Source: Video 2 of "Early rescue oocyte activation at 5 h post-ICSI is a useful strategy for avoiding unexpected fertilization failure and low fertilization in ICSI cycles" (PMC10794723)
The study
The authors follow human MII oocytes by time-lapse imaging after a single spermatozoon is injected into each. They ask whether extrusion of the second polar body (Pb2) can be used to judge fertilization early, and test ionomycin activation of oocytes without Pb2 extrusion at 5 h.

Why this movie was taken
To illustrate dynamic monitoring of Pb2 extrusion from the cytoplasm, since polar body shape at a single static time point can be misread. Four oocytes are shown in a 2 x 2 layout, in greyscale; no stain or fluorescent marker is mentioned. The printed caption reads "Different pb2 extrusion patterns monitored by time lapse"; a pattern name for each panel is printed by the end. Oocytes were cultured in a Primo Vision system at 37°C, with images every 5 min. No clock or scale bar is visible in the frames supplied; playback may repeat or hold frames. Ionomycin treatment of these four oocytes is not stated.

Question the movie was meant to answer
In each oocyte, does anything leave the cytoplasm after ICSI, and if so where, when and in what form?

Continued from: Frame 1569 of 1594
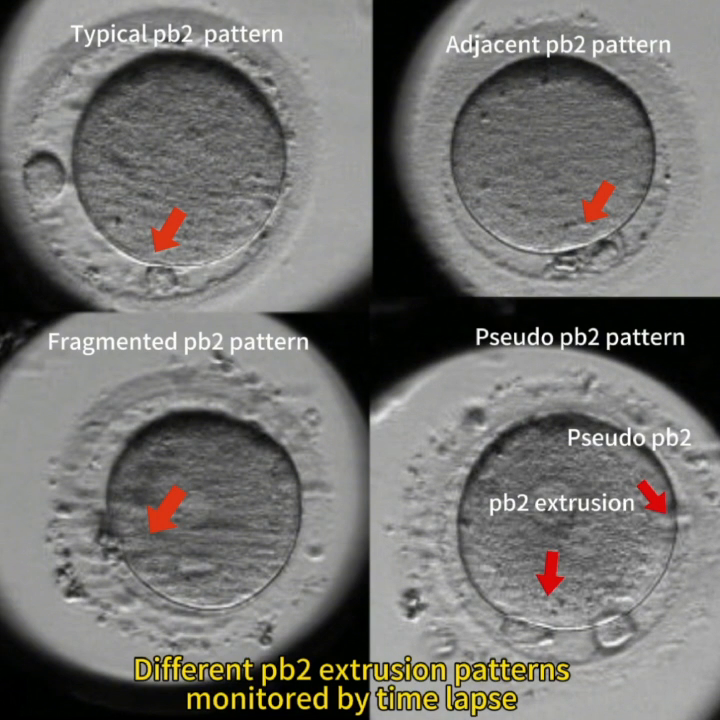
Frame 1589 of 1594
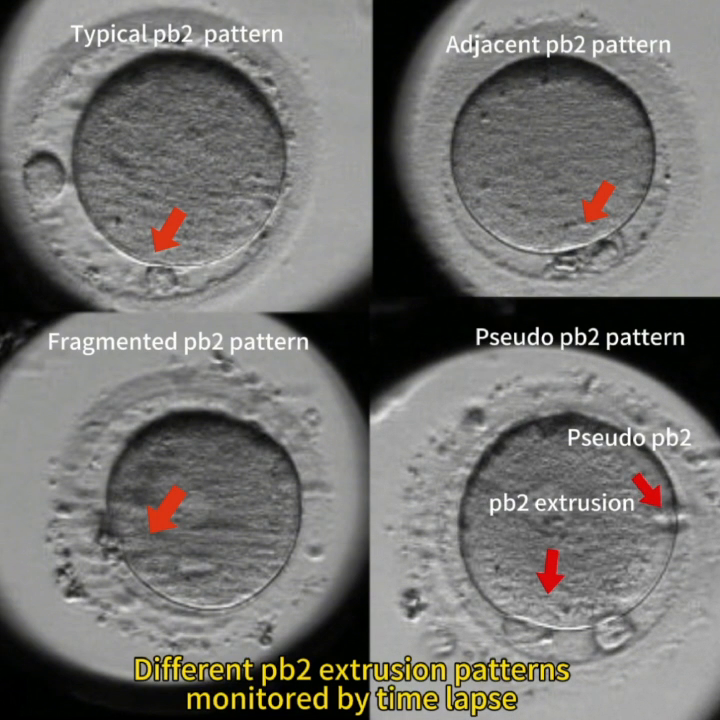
The lower-right egg has finished with meiosis II and now probably loses its pronuclei, while putting out nothing new. The larger smooth area, partly under the label, dims and loses its rounded edge over a few successive pictures, and only a cluster of small dark granules remains where its lower rim had been. Egg and surroundings barely move, so envelope breakdown before first mitosis is the likeliest reading. Its loss is less clear-cut than in the other eggs, because the label covers the middle and a slow focus drift could also blur it. The granules could be leftover nucleolar material or ordinary cytoplasmic granules.

Pb2 stays flattened against the same stretch of cortex and the first polar body stays beside it, which again favours completed division over a bulge that could be drawn back.

At the pseudo site, the streak still straddles the cortex, bright on both sides, without a rounded body or furrow. A fixed needle track or trapped cytoplasm still fits best, though its origin is not shown.

The other three eggs remain held images.

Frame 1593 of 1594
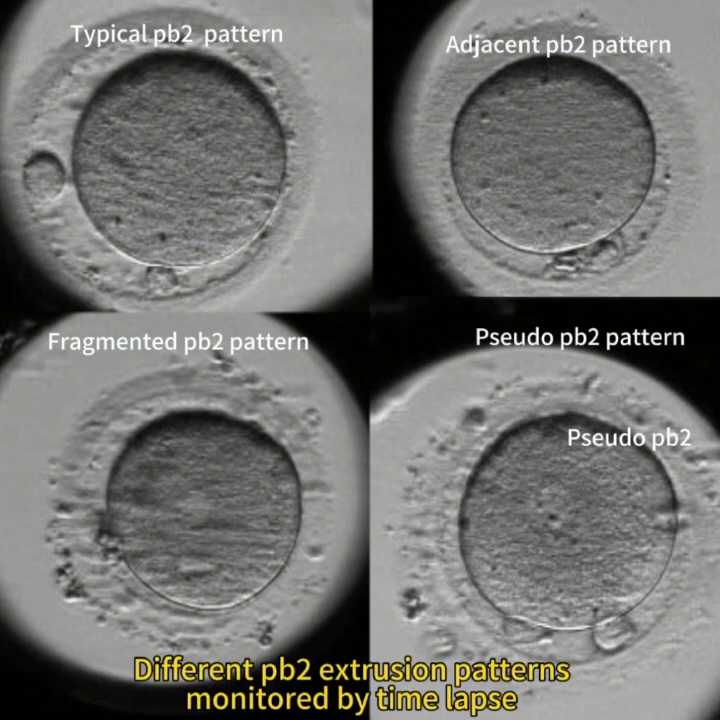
None of the four eggs visibly divides or changes shape over this last step. The arrows and one label disappear, uncovering cytoplasm and cortex they had hidden.

In the lower-right egg, the exposed centre holds a few dark granules in otherwise grainy cytoplasm, with no closed pronuclear outline. That supports the reading that its pronuclei have broken down, since the label no longer hides anything, though one lying out of focus remains possible. Its flattened Pb2 and neighbouring first polar body stay outside the cortex, and the streak still straddles the pseudo site without forming a body.

The upper-left egg keeps its separate Pb2, the upper-right its crowded fragments and the lower-left its lobed cluster. All four therefore probably completed meiosis II, least certainly the lower-left, where no furrow was seen, and each is held where its pronuclei have faded or are fading and before any cleavage. What differs is where Pb2 emerged relative to the first polar body and how intact the extruded cytoplasm stayed. These end views alone could not identify Pb2 reliably; watching it emerge could.

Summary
Each egg begins at metaphase II with a sperm injected. Sperm PLCζ is known to trigger calcium oscillations that end this arrest. Sister chromatids then separate on a cortical spindle, and an actomyosin ring pinches one set into Pb2. This unstained movie shows the outward result.

The upper-left egg extrudes a rounded Pb2 well away from the first polar body (frames 1–201). The upper-right extrudes one directly beside it (from about 466), and this Pb2 later splits and fragments (by 700). The lower-left probably releases small lobes beside an older cluster (773–969). The lower-right forms a true Pb2 that first shows beside the first polar body (1225) and separates from it (by 1324), while a streak at another cortical site never becomes a body.

All four eggs then show smooth central areas that are probably pronuclei: two abutting ones in the upper-right (652–745) and probably in the lower-right (1444–1534) and upper-left (331–361), and at least one in the lower-left (1000–1153). They fade with no cut at 403–412, 745–748, 1153–1156 (onset) and, less clearly, 1576–1588, which fits envelope breakdown before first mitosis. In the paper's other movie the same fading precedes cleavage. Each egg is shown up to about that point.

The eggs play one after another, forward and without replays, and are otherwise held.

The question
The movie answers most of this. Material clearly leaves three eggs: a single body far from the first polar body in the upper-left (201, 429), one adjacent to it in the upper-right (629), and a separate, later flattened body in the lower-right (1369, 1593). The lower-right's "Pseudo pb2" streak is already inside the cortex at frame 1 and reaches outward later, without forming a rounded body. The lower-left probably extrudes fragments (933–973), but a lobed cluster was present from frame 1 and no furrow was seen.

"When" is answered as order: in every egg Pb2, or the putative lobes, appears before the pronuclei. There is no clock. If each distinct picture is one 5-min acquisition, each egg's sequence lasts at least about 9–12 h, and published pronuclear fading near 24 h after ICSI (PMC10310608) suggests more. Abscission and chromatin content are not shown.

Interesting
1. Pb2 emerges about a quarter-turn from the first polar body in the upper-left egg but beside it in the upper-right. Either the first polar body drifted or the spindle moved along the cortex. The difference is clear; the cause is unknown. Before ICSI about 40% of human eggs have the spindle directly under the first polar body and fewer than one in ten have it more than 60° away (PMC11645447). Polarized-light imaging of the spindle from before ICSI through extrusion would separate drift from spindle movement.

2. Three eggs shrink around Pb2 extrusion: radius falls by about 2% in the upper-left, 4% in the upper-right and 3% in the lower-right, far more than Pb2's volume (under 1% of the egg) explains. A cohort study found egg area falling about 6% from ICSI to pronuclear appearance (PMC10310608), roughly 3% in radius. Cortical contraction or fluid loss could cause it, though focus or roll could contribute. The upper-right egg regains about 2% as its pronuclei fade (736–757). Three-dimensional volume measurements in activated and non-activated eggs would test this.

3. The lower-right streak outlasts both Pb2 extrusion and pronuclear formation. A sperm-induced cortical cone, which in mice regresses by pronuclear formation (PMC2746308), fits poorly because the streak is there at the start and persists. An ICSI needle track with trapped cytoplasm, a slow-healing cortical scar, fits better; confidence is low to moderate because injection is not shown. Recording the needle's entry site, then staining actin, membrane and DNA there in research-donated eggs, would distinguish a scar from a meiotic product.

